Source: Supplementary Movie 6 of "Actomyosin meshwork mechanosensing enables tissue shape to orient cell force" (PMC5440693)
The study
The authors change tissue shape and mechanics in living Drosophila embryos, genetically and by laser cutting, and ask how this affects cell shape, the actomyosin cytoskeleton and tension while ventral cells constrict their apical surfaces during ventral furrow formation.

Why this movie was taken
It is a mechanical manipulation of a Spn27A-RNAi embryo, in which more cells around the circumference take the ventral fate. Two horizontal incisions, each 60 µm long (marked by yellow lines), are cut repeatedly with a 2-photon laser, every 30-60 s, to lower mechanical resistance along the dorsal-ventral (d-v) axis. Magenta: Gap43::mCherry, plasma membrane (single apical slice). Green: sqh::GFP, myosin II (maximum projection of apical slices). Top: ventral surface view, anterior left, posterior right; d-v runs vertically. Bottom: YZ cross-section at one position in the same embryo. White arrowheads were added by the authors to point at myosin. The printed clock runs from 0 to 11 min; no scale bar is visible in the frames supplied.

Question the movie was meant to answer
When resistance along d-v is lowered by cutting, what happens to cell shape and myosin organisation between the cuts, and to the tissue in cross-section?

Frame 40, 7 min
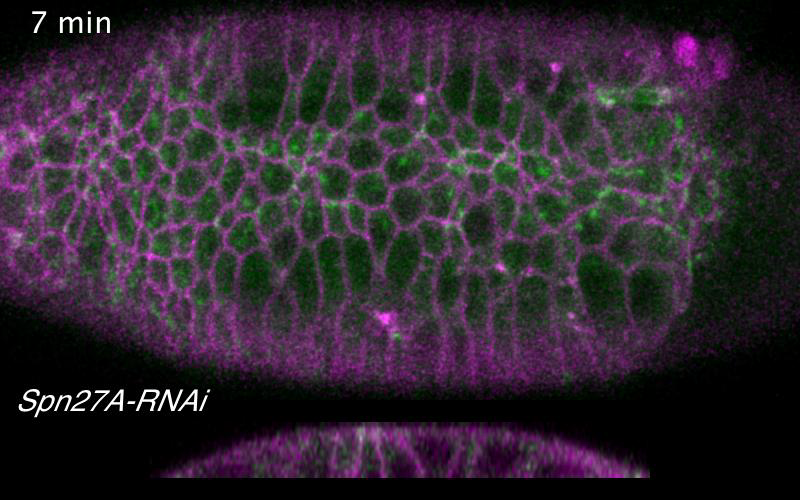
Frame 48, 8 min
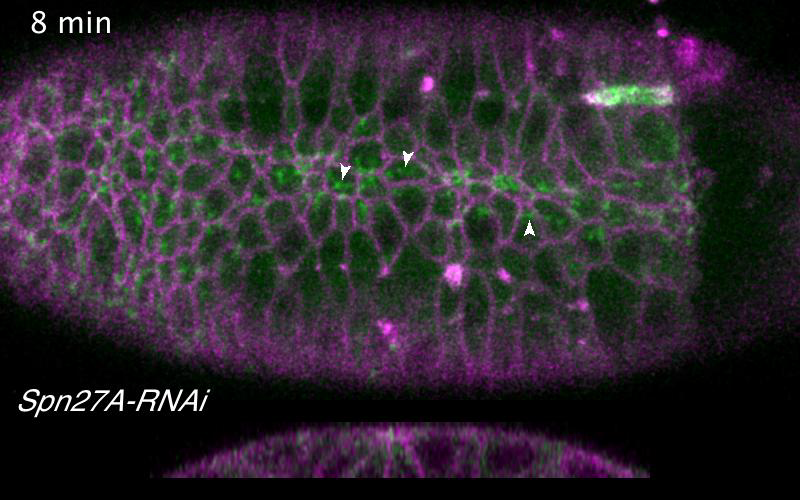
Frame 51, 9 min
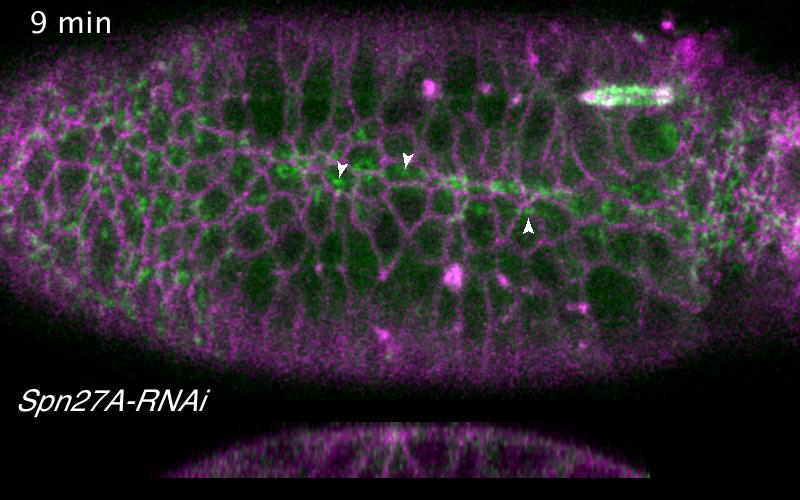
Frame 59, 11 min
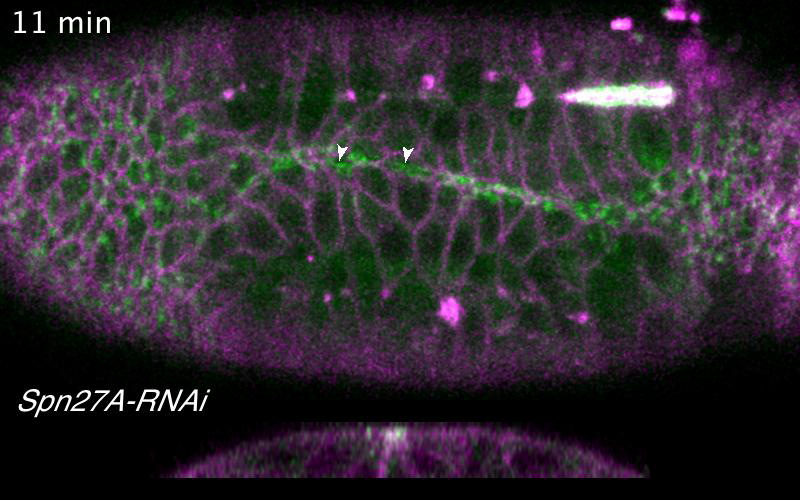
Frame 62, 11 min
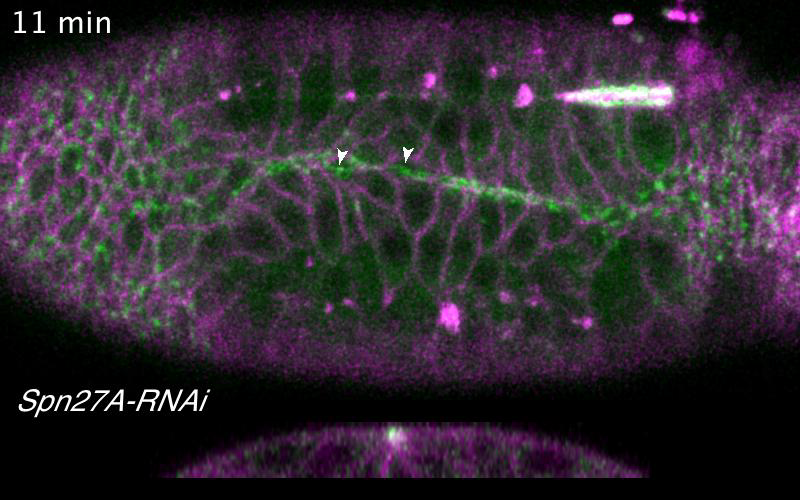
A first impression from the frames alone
Winner-take-all myosin: stretched cells beside the band lose their apical foci. Frames: around frames 37-48 several apices on the flank B side of the future band carry Sqh foci. By frames 56-62 cells there are long along d-v, enlarged and almost free of foci, while the band is bright. Inference: the foci may have been gathered into the band. Alternatively, cells that lose the tug-of-war may dismantle medioapical myosin when stretched or lose local Rho activation, leaving one contractile line. That would be mechanical competition among cells of probably equal fate.

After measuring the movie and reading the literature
Some cells beside the line lose myosin
In one fly embryo cut along both sides of its contracting belly, all 6 tracked myosin-bearing cells that ended beside rather than at the final myosin line lost over half their peak spots and 4 of them grew at least 1.5-fold, but whether the spots were dismantled, pulled into the line, damaged by the laser or simply transient is untested.

The decisive tests are missing. I did not track cells in uncut Spn27A-RNAi or in Movie 8; 3D apical area cannot be measured from one membrane slice; there is no Rho or ROCK reporter and no sham-laser control. The stretch-before-loss test was run and came out mixed.

What is seen is in one embryo. Among 43 tracked flank-B segments, 15 carried myosin foci. Nine ended at the final band, including all 5 that kept at least half their peak. The other 6 ended beside it, and 6 of 6 lost over half; 4 of 6 grew at least 1.5-fold (95, 99, 100, 116). This supports the first reader's observation for a few cells, although peak-to-end comparison favours loss and tracking is imperfect. Against a simple rule, 89 and 114 lost foci while shrinking, and 78 and 82 lost them without net growth. Many dark cells were never seen to carry foci: 21 of 43 stayed below threshold, though 106 among them has visible diffuse myosin that later disappears.

Stretch does not reliably come first: foci fell first in 3 of 6 timed cells, stretch in 2, with one tie. In 4 of 6, foci peak near minimum area, as in a pulse that is not held.

Kymographs show foci converging on the band, with a steady total between the cuts. That suits gathering, and 100 and 112 hold signal at their band-side edges. But transfer was not counted, loss could be offset by new band myosin, and totals in Movie 7 are not steady. Membranes converge under the band in YZ, so enlarged outlines may partly be slices below the apex. Cell 116 touches laser debris, and cut rows in Movie 7 lose GFP in steps, so damage contributes somewhere.

At tissue level, dark flanks beside contracting myosin recur in Movies 7 and 8; the uncut movie keeps its foci in a central patch.

The source paper's Fig. 4 and text give wedge cells, fibres and averages over 45 cells, but the passages read do not follow flank foci. Competition between pulsing neighbours (PMC4445457) and passive flank stretching (PMC8896829) are known. I favour gathering plus passive stretch with fading of weaker foci, about 50%. Active switching-off in losing cells is not excluded, but only the loss is shown.

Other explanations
(1) Losing cells dismantle myosin when stretched or lose Rho activation, about 20%. For: 95, 99, 100 and 116 lose foci and enlarge; 106 does so by eye. Against: stretch came first in only 2 of 6 timed cells; 89 and 114 lose foci while shrinking. No Rho or ROCK reporter. (2) Unratcheted pulses, about 18%. For: foci peak within 3 frames of minimum area in 4 of 6 timed cells; such pulses are known. Against: 2 of 6 do not fit, and foci mostly do not return by the end. (3) Laser removal or bleaching as sole cause, about 12%. For: 116 touches incision debris; Movie 7 cut-row GFP falls in steps (46, 43, 35, 35, 34, 28) more than mid-tissue (47, 44, 41, 40, 39, 38). Against: 78 and 95 are away from debris, and main-movie GFP between the cuts shows no cut-locked step.

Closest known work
Nearest opened: PMC4445457 (passages): neighbouring ventral cells compete for area by force balance; unratcheted pulses relax, ratcheted ones keep myosin. Same: competition, relaxing cells. Left as new: the fate of foci in cells beside a single line formed between two cuts. PMC8896829 (passages): flanking non-constricting mesoderm cells are stretched by constricting ones and recoil when myosin is inhibited. Same: passive stretch. Differs: does not show, in passages read, foci lost from cells that had them. PMC7054018 (review, passages): graded contractility. PMC5693868 and PMC4846315: search results only. From memory, not tested: Bhide et al. 2021 on mechanical competition in lateral mesoderm, probably closer still; not returned by searches.

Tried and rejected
Whole-field GFP bleaching: mean 58.3 to 56.8 while membrane falls 90.7 to 57.1. Spliced or repeated frames: none seen, frame differences 9.5-12.4. Cut-locked loss: the membrane signal falls most every third frame (-1.28 against -0.24 and -0.61), compatible with cuts about every 33 s, but GFP between cuts does not (-0.012, -0.038, -0.016). Automatic yellow-line detection in Movie 7 failed. Corrected from my first report: 102, not 91, is the fifth cell that kept foci; 119 (peak 14) is intermediate, not foci-free; 78 peaks 3 frames, not 2, from minimum area; 95 also enlarged; gathering lowered from 65 to 50%.

